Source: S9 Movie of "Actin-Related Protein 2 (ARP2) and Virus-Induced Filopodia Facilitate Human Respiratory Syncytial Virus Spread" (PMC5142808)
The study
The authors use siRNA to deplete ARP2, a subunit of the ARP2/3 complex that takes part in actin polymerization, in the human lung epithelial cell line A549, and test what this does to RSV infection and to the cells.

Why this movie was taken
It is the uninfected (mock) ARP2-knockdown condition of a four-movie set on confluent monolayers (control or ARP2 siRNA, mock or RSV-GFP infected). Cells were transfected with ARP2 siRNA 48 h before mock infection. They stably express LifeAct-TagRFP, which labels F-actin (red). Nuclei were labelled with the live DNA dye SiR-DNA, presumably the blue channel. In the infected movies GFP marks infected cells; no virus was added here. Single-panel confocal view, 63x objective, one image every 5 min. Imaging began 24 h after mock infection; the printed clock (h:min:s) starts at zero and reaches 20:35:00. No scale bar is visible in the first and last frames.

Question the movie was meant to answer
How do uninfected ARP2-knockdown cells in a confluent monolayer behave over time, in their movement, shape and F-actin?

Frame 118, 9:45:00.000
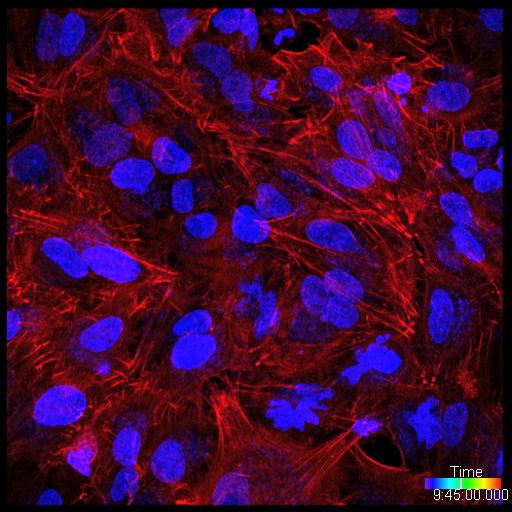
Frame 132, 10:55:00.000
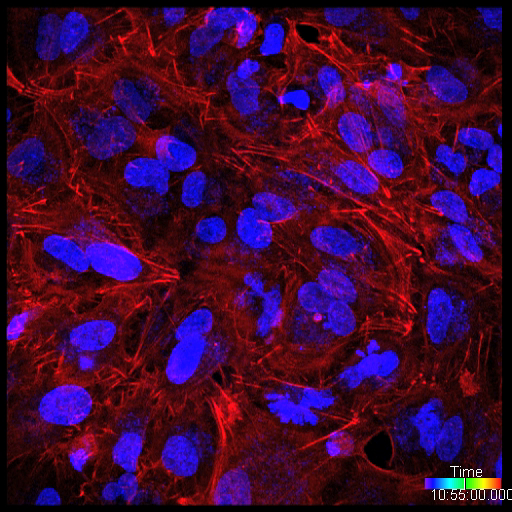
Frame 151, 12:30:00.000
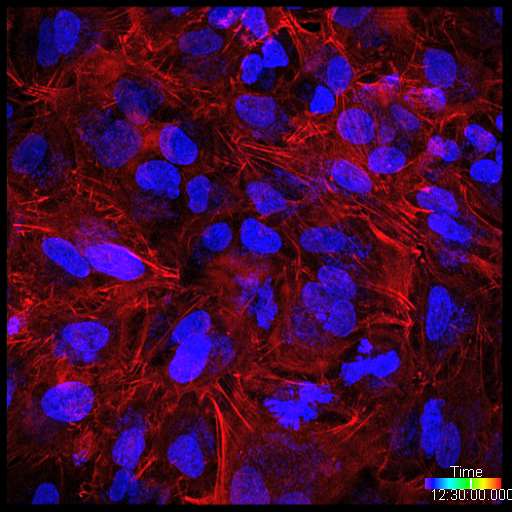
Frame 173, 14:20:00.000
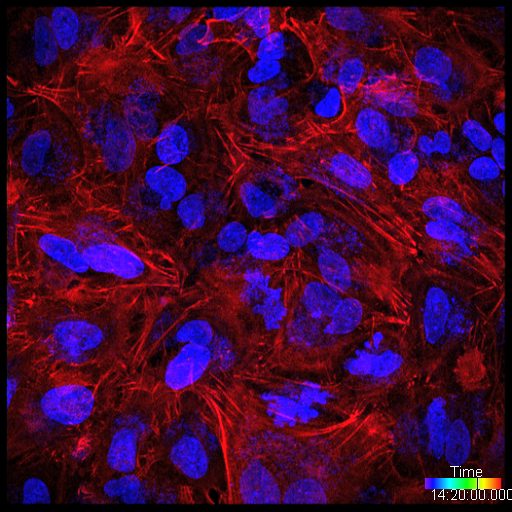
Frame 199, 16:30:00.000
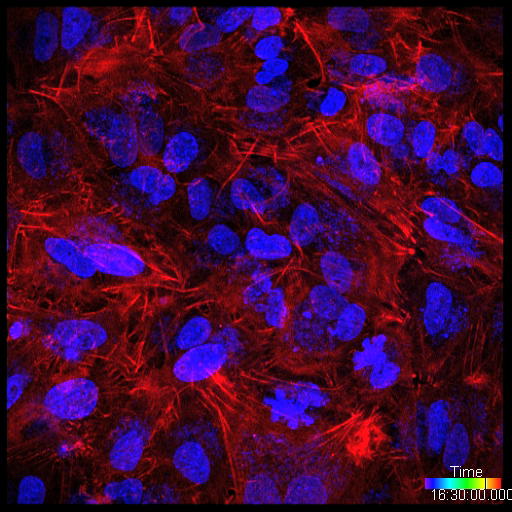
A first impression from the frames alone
Nuclei of two cells become pointed and actin-covered hours before their abrupt collapse. Seen: the left-centre nucleus is a smooth oval early but by about 12:30-17:35 looks longer, pointed and increasingly overlaid by F-actin. The larger nucleus below shows a similar overlay and pointed outline from about 15:50. They collapse at 17:40 and about 18:50. Both had stayed almost in place for many hours beside strong cables. Inference: rising perinuclear tension may precede death or detachment, so nuclear stretching could forecast it. Progressive dye dimming or altered focus might exaggerate the overlay.

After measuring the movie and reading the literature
Nuclear actin not shown to forecast cell collapse
Two cells that collapsed late in the movie did gain actin signal over their nuclei hours earlier, but no lasting pointing could be measured, lengthening was small, similar changes occurred in nuclei that lasted to the end, and at least one other cell collapsed without them.

In this uninfected ARP2-knockdown monolayer two large, nearly stationary cells collapse late. The long nucleus left of centre (A) is whole at 17:35 and shrinking at 17:40; the larger nucleus of the pair below (B) shrinks after 18:45. Did their nuclei announce it?

The decisive test, scoring every collapsing and surviving nucleus, was not run, and nothing here measures tension or the kind of death. What follows concerns these two cells and the nuclei that could be tracked.

Seen in 2 of 2: actin signal over the nucleus rises hours before. A goes from about 63 to 94 while its surroundings go from 77 to 90; B from about 46 to 59-78, with cables crossing it from frame 163. Field red is flat, so dye dimming alone is not the cause, though a local height change may contribute. Lengthening is small in A (9% with independent labels; 5-20% across masks). B ends near its starting shape, but is longer than at its own mid-movie minimum of 1.34. Measured pointing is confirmed in 0 of 2, and B has one clean late frame for it. The pointed look of A coincides with a neighbour overlapping it and saturated blue display.

The forecast is not supported. Of 13 nuclei comparable over the same windows, A ranks second for actin gain, which favours the first reader; but 3 of 12 others lengthen more, and one (253,243) matches A in nearly all respects and is still tracked at frame 248. In the siControl mock movie, one nucleus with aspect ratio 2.29, narrow tips and strong cables is followed for frames 175-245 and intact at 248; another doubles its aspect ratio and persists. These refute a general rule, not one special to knockdown cells, and they may have collapsed after filming. Of the four main-movie collapses viewed, D shows no overlay and becomes compact first, and C has no obvious stretching. So the signs are neither sufficient nor necessary in what was counted; a weak association remains possible.

The most economical reading, inferred, is that fibres come and go above or below flat nuclei. An untested lead: A and B are among the brightest for DNA dye, imaged at 50 nM every 5 min, and that dye is light-toxic in dividing cells; brightness may equally be DNA content.

The source passages and Fig 9 do not treat nuclear change before collapse. Contractile fibres deforming nuclei, with apoptosis, are known after ADF/cofilin loss. Low interest.

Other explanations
1) Rising perinuclear tension precedes death (first reader): about 0.15. For: A's high ranks above; cables beside both; ADF/cofilin loss links contractile fibres, deformed nuclei and apoptosis (PMC4678118). Against: 0 of 2 measurably sharpened, elongation small or unclear, survivors with similar or stronger signs, D without signs. Tests needed and impossible here: force or myosin readout, myosin relaxation, lamin, DNA-damage and caspase reporters.
2) Dye or light damage as a contributor to collapse: about 0.3, not exclusive of the best explanation. For: A and B are in the top 2-3% for DNA dye, D looks bright; 50 nM SiR-DNA imaged every 5 min. Against: a bright lobed nucleus beside D persists; brightness may be DNA content; no dye-free control.
3) Local height or focus change sampling another actin layer: about 0.35 as a contributor to overlay. Whole-field drift is unlikely since red/ring rises in some nuclei and falls in others.
4) Neighbour overlap and saturated blue display creating the pointed look: about 0.6 for that feature alone.

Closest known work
Nearest opened: PMC4678118, ADF/cofilin-1 co-depletion gives contractile stress fibres, actomyosin- and LINC-dependent nuclear deformation and apoptosis. Same: actin fibres pressing nuclei, and cell loss. Different: other genes, and Arp3 knockdown reverses the phenotype; no per-cell forecast in the passages read. What would be left as new is only a per-cell forecast, which this movie does not establish. PMC10509460 (opened): nanomolar SiR-DNA with light causes chromatin bridges and DNA damage in dividing cells; relevant to the dye rival, not to interphase collapse. Abstracts only: PMC5962532 (SiR-Hoechst DNA damage response below 1 uM), PMC5730574 (apical actin cables, lamin A/C and nuclear shape), PMC4796365 (Arp2/3-driven nuclear deformation in dendritic cells).

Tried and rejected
Threshold and watershed tracking merged touching pairs; a larger opening with a solidity filter was used but left B only four clean frames after 120-125, so B's late shape is weakly measured. A first all-nucleus tracker returned nothing and was rewritten. A best-window comparison gave rises of 1.06- to 2.6-fold in other tracks against 1.79 for A; it is no longer used as main evidence because A's track runs to frame 222, past its collapse, one track (210,338) is B itself, and many tracks end before the fate is known. Nucleus (305,225), whose track ended at 201, was seen intact later. Frame 249 was dropped (frame-difference jump 49.7). Not done: blinded scoring of every collapse, tracking in S10 and S11, scoring of collapses in S8.

